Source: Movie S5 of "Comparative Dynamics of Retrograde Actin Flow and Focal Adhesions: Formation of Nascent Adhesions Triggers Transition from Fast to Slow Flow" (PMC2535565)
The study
The authors film spreading cultured cells to ask how focal adhesions (sites linking the actin network to the substrate) relate to retrograde actin flow, the movement of the network from the cell edge towards the centre. Previous work distinguished two zones: the lamellipodium at the periphery and the lamellum between it and the cell body.

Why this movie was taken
To view adhesions and peripheral cytoplasm together in one cell. It shows a spreading REF-52 rat fibroblast expressing YFP-paxillin, with no drug treatment mentioned. A single merged panel: enhanced phase contrast in grey (cell shape and texture of the actin network), YFP-paxillin fluorescence in red (adhesion sites). Phase images are 5 s apart and fluorescence images 20 s apart, so red should update less often than grey. Total about 6 min; field of view 75 × 55 µm (about 0.24 µm per pixel); no printed clock or scale bar.

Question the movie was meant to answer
Where are paxillin-marked adhesions relative to the zones of the cell periphery, and how do the adhesions, the zones and the cell edge change over time?

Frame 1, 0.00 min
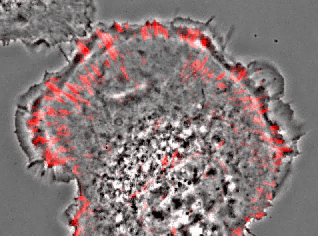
This REF-52 fibroblast is spreading by coupling actin assembly to adhesion. In migrating cells generally, Arp2/3-driven polymerization at the membrane builds a thin lamellipodium whose network flows rapidly rearward. Behind it, the lamellum holds a slower, myosin-contracted network. Focal adhesions link actin to integrins through proteins such as talin and vinculin, resisting the flow and turning it into traction; paxillin is an early-arriving scaffold that marks them. The movie asks whether adhesions respect the boundary between these two zones, and whether that boundary and the cell edge shift as adhesions form or age.

At the start, the cell is protruding unevenly. Thin, smooth lamellipodia fan out along both flanks, while across much of the front the edge has little or no lamellipodium and paxillin lies almost at the membrane. Where lamellipodia exist, they are nearly free of paxillin, and the outermost adhesions cluster at their base, along a phase-dark ridge that probably marks the lamellipodium–lamellum border. More adhesions lie behind in the lamellum, many elongated toward the edge, as expected if they bear tension from radially pulling actin. These inner adhesions may record earlier positions of the border, but one frame cannot show their history. The granular, organelle-rich cell body has only scattered paxillin.

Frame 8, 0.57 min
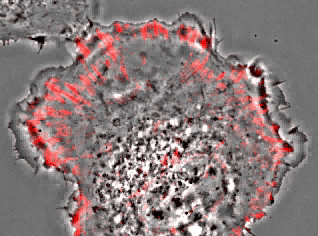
The cell keeps pushing out lamellipodia while its established adhesions stay put, so over half a minute the edge is far more dynamic than the paxillin-marked anchors. The left lamellipodium advances by roughly 1–2 µm, while the adhesions at its base and in the lamellum behind barely move. Its outer part remains nearly free of paxillin, consistent with protrusion driven by actin polymerization ahead of the adhesions.

On the right flank, the rounded lobe behaves differently: its upper part folds back into a compact, phase-dark ruffle, and a dark ridge becomes continuous below it, lying outside the former lobe base. Probably the sheet was poorly anchored, so rearward flow and contraction piled its actin up. Weak paxillin signal now overlies the ruffle and ridge; this could be new adhesions, but thicker cytoplasm holding more unbound YFP-paxillin would look similar. Farther down this flank, a new lamellipodium extends beyond a strong, pointed adhesion cluster that holds its position.

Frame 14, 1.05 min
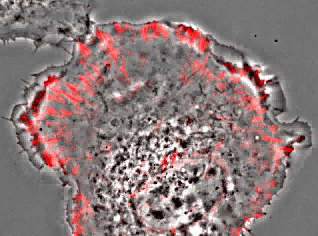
The cell is now opening new lamellipodium where its edge was concave and condensing actin-rich ridges behind older ones. On the right shoulder, a thin sheet bulges out between the front adhesion cluster and the ruffle, mostly in the second half of the interval. It is nearly free of paxillin, as expected for polymerization-driven protrusion. The compact ruffle has spread into a dark ridge at the base of this new sheet instead of being carried inward, so it is probably held there by adhesions or balanced by continuing protrusion.

On the upper left flank, a similar paxillin-bearing ridge has formed 1–2 µm ahead of the older, stationary adhesions, while the edge outside it hardly advances and lower down pulls back slightly. Probably the lamellum border is stepping forward onto new adhesions, narrowing the lamellipodium. However, the paxillin signal follows the dark ridges closely, so thicker cytoplasm could still contribute. On the right lobe, the pointed adhesion cluster holds while the sheet below it withdraws.

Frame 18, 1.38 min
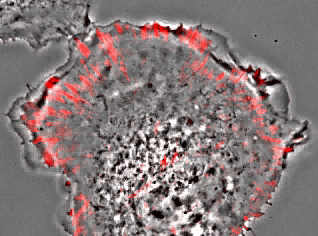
The cell is redistributing protrusion around its edge while its main anchors hold. On the right shoulder, the new lamellipodium pushes out beside the front adhesion cluster but pulls in and folds nearer the ruffle. Just below, another sheet advances by roughly 1–1.5 µm and fills the notch beside the right lobe. That lobe collapses into phase-dark folds, yet the pointed adhesion at its base stays put. Probably sheets without firm attachments are lifted and swept back by actin flow, whereas anchored lamellum resists.

The left tip's outer paxillin patches, first seen ahead of the older adhesions less than a minute ago, dim but hold their place as the edge outside the upper left ridge withdraws by up to about 2 µm. This still fits a border stepping forward onto new adhesions. Paxillin seems to vanish from the upper left and right-shoulder ridges, but in this single fluorescence image weak signal drops across the whole cell, by about a third over the nucleus, while strong adhesions keep theirs. The fading is therefore poor evidence that adhesions came apart.

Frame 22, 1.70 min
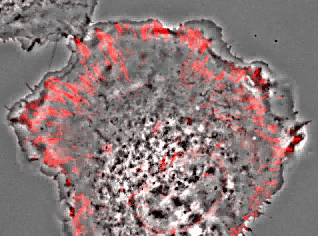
The cell is planting a new adhesion inside its right-flank lamellipodium. In the smooth sheet below the ruffle, a faint paxillin spot appears roughly 2–3 µm outside the existing border, where no signal lay before. The sheet there is still thin and pale, so piled-up cytoplasm does not explain it; a zoomed movie of this region (S7) resolves a short, radially elongated streak, as expected for a nascent adhesion. Paxillin also becomes strong near the outer end of the right lobe's folds, which compact into one dense mass beside the unmoved older adhesion. Thick cytoplasm may add signal there, but a second new attachment is plausible.

Elsewhere, the front sheet bulges about 1 µm farther beside the adhesion cluster, and a small sheet emerges outside the ruffle, probably by renewed actin polymerization. On the upper left flank, the phase-dark ridge fades as thin lamellipodium extends outside it, while paxillin persists at its upper end, so adhesions are likely there. Weak paxillin signal recovers across the whole cell, including the ridges and nucleus, so its earlier loss was largely a matter of detection.

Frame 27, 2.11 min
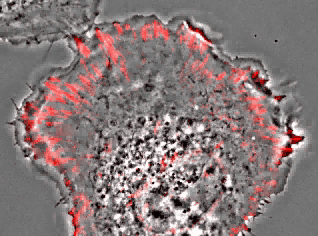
The cell is drawing its right-side lamellipodium back around the adhesion it has just planted. The sheet below the ruffle lifts and collapses mostly within about 5–10 s, leaving blurred, out-of-focus remnants, but the paxillin spot remains. It enlarges and slides inward by only about 0.5 µm, and a dark, pointed fold condenses on it. Because the paxillin came first, in thin sheet, the fold probably forms where the adhesion holds the actin while unanchored sheet is swept back. The paxillin near the right lobe's outer end also persists, supporting a second new attachment.

The sheet beside the front adhesion cluster narrows more gradually, then folds into a sharp ridge along the cluster's outer side. Paxillin stands out on this ridge, but it was largely there before the fold sharpened and simply shows more clearly against the darker phase image.

Elsewhere along the front, a thin lamellipodium now extends about 1 µm beyond adhesions that have not moved. Similar sheets widen outside the ruffle and advance below the right lobe. On the left flank, the pointed tip withdraws by roughly 1–2 µm toward the paxillin-bearing ridge. Thus the edge repeatedly advances and collapses, but retreat largely stops at adhesions.

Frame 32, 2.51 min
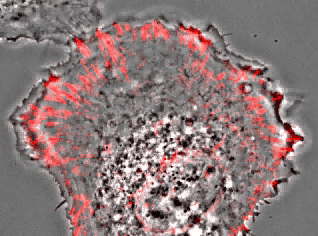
The cell is rebuilding its right-flank border at the newly planted adhesion. Between that adhesion and the one at the right lobe's outer end, a thin strand appears, then thickens into a smooth, inward-curved ridge. Paxillin is strongest at the two ends and sparse in between, as expected for a contractile actin arc pulled taut between anchors, though a refolded sheet is possible. The ridge lies a few micrometres outside the older border, and the new adhesion has now almost stopped sliding. Adhesion came first and the border followed within about 50 s, but the sequence alone does not prove cause.

The small sheet outside the ruffle folds back within about 10 s, and another emerges there by the end. A phase-bright, dark-rimmed vesicle becomes distinct behind the ruffle, probably a macropinosome closed off by folding membrane. Beside the front cluster, new lamellipodium extends about 2 µm beyond the earlier ridge, which stays put and retains paxillin, so adhesions are likely beneath it. The left tip re-extends by about 1 µm, whereas the sheet below the right lobe withdraws toward paxillin-rich lamellum, leaving spikes.

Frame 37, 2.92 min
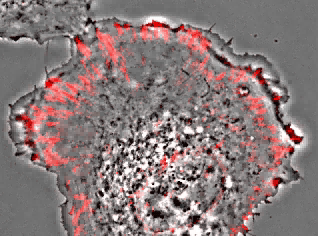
The cell is linking separate dark ridges along the right flank into one nearly continuous border, with fresh lamellipodium outside its upper half. The shoulder sheet widens by roughly 2 µm, then spreads down past the former ruffle, with wrinkles appearing in its outer end. It stays nearly free of paxillin, while the signal concentrates in patches along the border, which hardly moves. One patch is the adhesion that arose inside the earlier sheet; it now marks the border itself. Probably actin polymerization rebuilds the sheet from lamellum held by adhesions. The lower ridge persists and looks less bowed, compatible with a taut actin arc but not proof of one.

At the front, the narrow lamellipodium instead withdraws into a sharp ridge along the unmoved adhesions, and the left tip likewise blunts and folds. Paxillin looks brighter on both ridges as they darken, but most of that change occurs while the fluorescence image is unchanged, so it reflects the darker phase background and says nothing about new adhesions. Beside the neighbouring cell, a new sheet reaches the contact zone. The probable macropinosome persists and drifts slightly inward.

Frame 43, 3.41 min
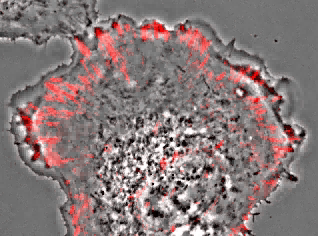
The cell is again extending lamellipodium from adhesion-rich margins, including places where it had just folded. At the front, smooth lobes push 1–2 µm beyond the former ridge on either side of the central adhesion cluster. On the left flank, the sheet widens above and below the folded tip, replacing spikes with a smoother edge. The new sheets are nearly free of paxillin, while the elongated adhesions behind hold their positions, as expected if polymerization resumes from an anchored lamellum. The left ridge keeps its paxillin, so adhesions beneath it are now more plausible, although its dark folds remain.

Outside the former ruffle, a rounded, faint sheet billows out within about 15 s and then stalls; its blurred rim suggests it is lifted and poorly attached. At the far end of the right border, paxillin forms radial streaks, favouring tension-bearing adhesions over piled-up cytoplasm alone. The small sheet below collapses into a rod-like fold. The border's upper part fades, so its continuity was short-lived.

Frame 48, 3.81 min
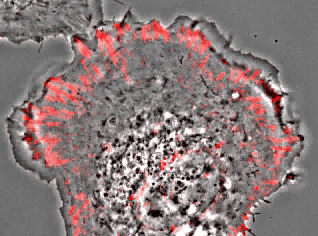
The cell keeps protruding from adhesion-anchored margins while poorly held sheets collapse, most abruptly on the upper left flank. There, a broad lamellipodium is still spread until the last 5 s or so, then retreats almost to the outermost elongated adhesions, leaving blurred remnants that suggest it lifted. Those adhesions do not move, consistent with anchored lamellum limiting the retreat.

Around the left tip, the ridge's dark folds flatten as the sheet outside it smooths and widens. Paxillin persists along much of the former ridge, strengthening the case for adhesions there.

On the right flank, the shoulder sheet advances 2–3 µm as the billowing sheet beside it pulls in. The border's upper ridge flattens, leaving streaked paxillin consistent with adhesions. Its middle thickens into a dense band around the adhesion planted two minutes earlier, which has not moved; the diffuse signal around that adhesion is probably piled-up cytoplasm. A new lamellipodium, nearly free of paxillin, fills the notch beside the radial adhesions. Lower still, a small paxillin spot appears on the rod-like fold, possibly another new attachment, though the fold is thick. The probable macropinosome moves roughly 1 µm inward.

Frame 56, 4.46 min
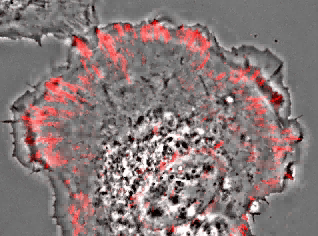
The cell is starting two new adhesions inside its right-shoulder lamellipodium. As the sheet advances roughly 2 µm, a faint paxillin spot appears in thin sheet well outside the border. A zoomed movie of this region (S6) resolves it, and a still fainter second spot nearer the shoulder's tip, while the sheet there is flat and unfolded. In the last 5–10 s a sharp crease forms at the second spot. As on this flank at 1.7 min, paxillin precedes the fold, so the spots are probably nascent adhesions that begin to hold the sheet.

On the older border, the dense band's lower tail thins and fades, while two paxillin-rich patches hold their position. The lower one is the adhesion planted at 1.7 min; the upper may be partly thickness. New sheet fills the gap outside the band down to the radial adhesions. On the rod-like fold below, the paxillin spot enlarges and stays put, strengthening the case for an attachment.

At the front, the lobe beside the central adhesions collapses in the last 5 s to their unmoved outer ends. On the left, a narrow sheet regrows outside the exposed adhesions, and the tip's dark ridge sharpens again. The probable macropinosome drifts another 1–2 µm inward.

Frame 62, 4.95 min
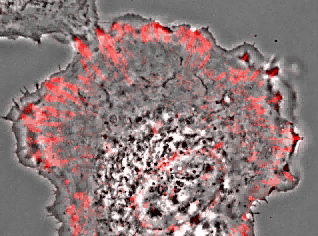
The cell consolidates its two new shoulder adhesions as the lamellipodium folds around them. The crease in the sheet tightens into a dense knot over about 20 s, and the sheet beside it lifts in the last 5–10 s, leaving blurred remnants. Paxillin on the knot enlarges and slides inward by only about 0.6 µm; closer up (S6), a compact streak stands out from dimmer surrounding signal. Probably an adhesion holds the knot in place while flow and contraction pile cytoplasm on it. The spot nearer the front also grows, under a small dark fold, and slides about 0.5 µm. Inward of these, the older band flattens and its upper paxillin patch largely fades, so that patch was probably mostly thickness; the lower one, the adhesion planted at 1.7 min, persists.

The sheet outside the radial adhesions draws back into a taut, pointed edge at their tips. Just below, a lamellipodium advances about 2–3 µm past the paxillin spot left by the rod-like fold, which holds its position.

At the front, the collapsed lobe becomes a sharp ridge on unmoved adhesions as fresh lamellipodium grows beside it. On the left, the sheet narrows and leaves spikes, but the elongated adhesions remain. The probable macropinosome drifts slightly inward.

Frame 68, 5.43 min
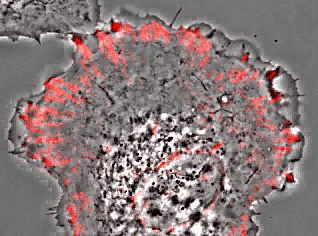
The cell is drawing its lamellum border out to the new right-flank adhesions. The shoulder knot and the adhesion planted at 1.7 min become the two ends of a thickening, curved dark fold, and a smooth, nearly paxillin-free sheet spreads outside it. This repeats what happened lower on the flank between 1.7 and 2.5 min: paxillin first appeared ahead of the border, and a dark ridge then formed between the anchors. It suggests that adhesions set where the border re-forms.

Around the radial adhesions, the taut dark edge dissolves within about 15 s. Paxillin remains as inward-pointing streaks that hold position as a sheet grows 2–3 µm outside them, which separates persistent adhesions from signal due to thick, folded edge. Just below, the lamellipodium that had advanced collapses mostly within 5–10 s onto the paxillin spot already there and compacts into a dense clump around it, so this signal is probably an adhesion with cytoplasm piled over it.

At the front, the lobe nearest the neighbouring cell lifts, leaving a faint remnant beyond a new ridge, while a long spike appears beside the unmoved central adhesions. The left tip re-extends by 1–2 µm as the sheet above it withdraws onto the adhesions. The probable macropinosome barely moves.

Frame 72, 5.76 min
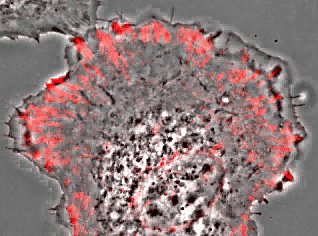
The cell re-forms a lamellipodium–lamellum border along its right shoulder, now at its newly planted adhesions. The sheet smooths and advances by roughly 1–2 µm, while the thick, curved fold straightens between the shoulder adhesion and the one planted at 1.7 min, and a dark ridge extends from there toward the radial adhesions. Paxillin marks only parts of this ridge, and the sheet outside it is nearly free of signal. The border is therefore probably an actin fold or arc strung between separate adhesions, not a continuous row of them. Lower down, this sheet narrows while the spikes along its edge persist.

The sheet regrown outside the radial adhesions folds back to a point at their tips, yet their streaks persist. The clump below stays dense, but paxillin is concentrated at the spot that predates it, as expected for an adhesion under folded sheet.

The front and left-tip sheets narrow, leaving spikes beyond adhesions that stay put, while a small new sheet grows near the neighbouring cell.

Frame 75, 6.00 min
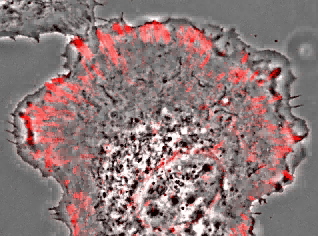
The cell ends the movie with lamellipodia still turning over outside stationary, adhesion-anchored lamellum. A smooth sheet advances about 1 µm along the front, where the long spike is no longer visible, and the left tip regains a broader sheet. Beside the radial adhesions, a creased fold opens into a rounded, nearly paxillin-free lobe within about 10 s. Probably polymerization resumes from edges the adhesions hold. Meanwhile, the upper shoulder sheet breaks into folds and its edge becomes notched.

The right-flank adhesions planted during the movie are all still in place: one from 1.7 min and two from about 4.3–4.6 min. The ridge extension toward the radial adhesions fades while the oldest of the three keeps its short paxillin streak, so actin folds come and go between adhesions that stay. At the left tip, paxillin looks stronger along a sharpening dark ridge, but much of this reflects the darker phase background, so it does not show new adhesion.

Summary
The fibroblast spreads by extending thin lamellipodia from lamellum held by adhesions, planting new adhesions inside some of those sheets, and re-forming its border at them. In cells generally, polymerization pushes the edge out while retrograde flow and myosin contraction pull actin back; adhesions resist that pull. Flow was not measured here, so these forces are inferred.

From 0 to 1.4 min, sheets advanced on both flanks, outer paxillin patches appeared at the left tip from about 0.7 min, and the right lobe collapsed beside a stationary adhesion. At 1.70 min a paxillin spot appeared inside the right-flank sheet. The sheet collapsed around it (about 2 min), and by 2.51 min a dark border ran from it to the right lobe. From 3.8 min, sheets collapsed on the upper left, at the front (4.46 min) and on the right shoulder (4.95 min), usually back to adhesions that did not move. At 4.3–4.6 min two more spots appeared in the shoulder sheet, and by 5.43 min a dark fold joined one of them to the 1.70 min adhesion.

Comparing 0 and 6.00 min, many elongated inner adhesions kept their positions. Outermost paxillin lies about 2 µm farther out at the left tip and 2–4 µm along parts of the right flank, so the lamellum gained ground.

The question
Most adhesions lie at the base of the lamellipodium and behind it, in the lamellum, but new ones begin ahead of the border. The three clearest right-flank cases arose about 2–4 µm outside it, in thin, unfolded sheet. Each slid inward by roughly 0.5–0.7 µm, then stayed within about 0.5 µm to the end. The edge, by contrast, advanced and collapsed within seconds to tens of seconds, with retreat often stopping at adhesions (3.81, 4.46 min).

The order was repeated: paxillin spot, fold at the spot, then a dark border reaching it within about a minute (1.70 to 2.51 min; about 4.3 to 5.4 min). This supports adhesions setting where the border re-forms. The study's movie of another cell with labelled actin (S8) shows the same order, and its poly-lysine movie (S10) is captioned as showing uniform flow at the periphery.

The timing does not by itself prove cause: flow was unmeasured and fluorescence came only every 20 s. Folded cytoplasm adds diffuse paxillin signal, and the merged image makes paxillin look stronger over dark ridges, so spots first seen on folds (right lobe, lower right flank) are less certain.

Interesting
A phase-bright vesicle appeared behind the right ruffle at about 2.5 min and moved roughly 5 µm inward by 4.95 min, then nearly stopped. It is probably a macropinosome, meaning that failed protrusions may feed fluid uptake and membrane recycling. I am moderately sure; fluorescent dextran and a membrane marker would test it.

New adhesions enlarged just as the sheet around them collapsed. In rat embryonic fibroblasts, adhesions along filopodia matured only where the nearby lamellipodium cycled between protrusion and retraction (PMC4167701). Collapse may likewise load and strengthen the new anchors here; that is a guess. Imaging paxillin with actin speckles every few seconds, with and without blebbistatin, could separate loading by contraction from loading by flow.

Dark, curved threads became more conspicuous in the inner lamellum from 2.92 min onward. They are probably mitochondria entering newly spread cytoplasm, perhaps along microtubules to supply ATP. I am fairly unsure, because thinning cytoplasm or a focus change could simply reveal them. A mitochondrial dye and low-dose nocodazole would test this.

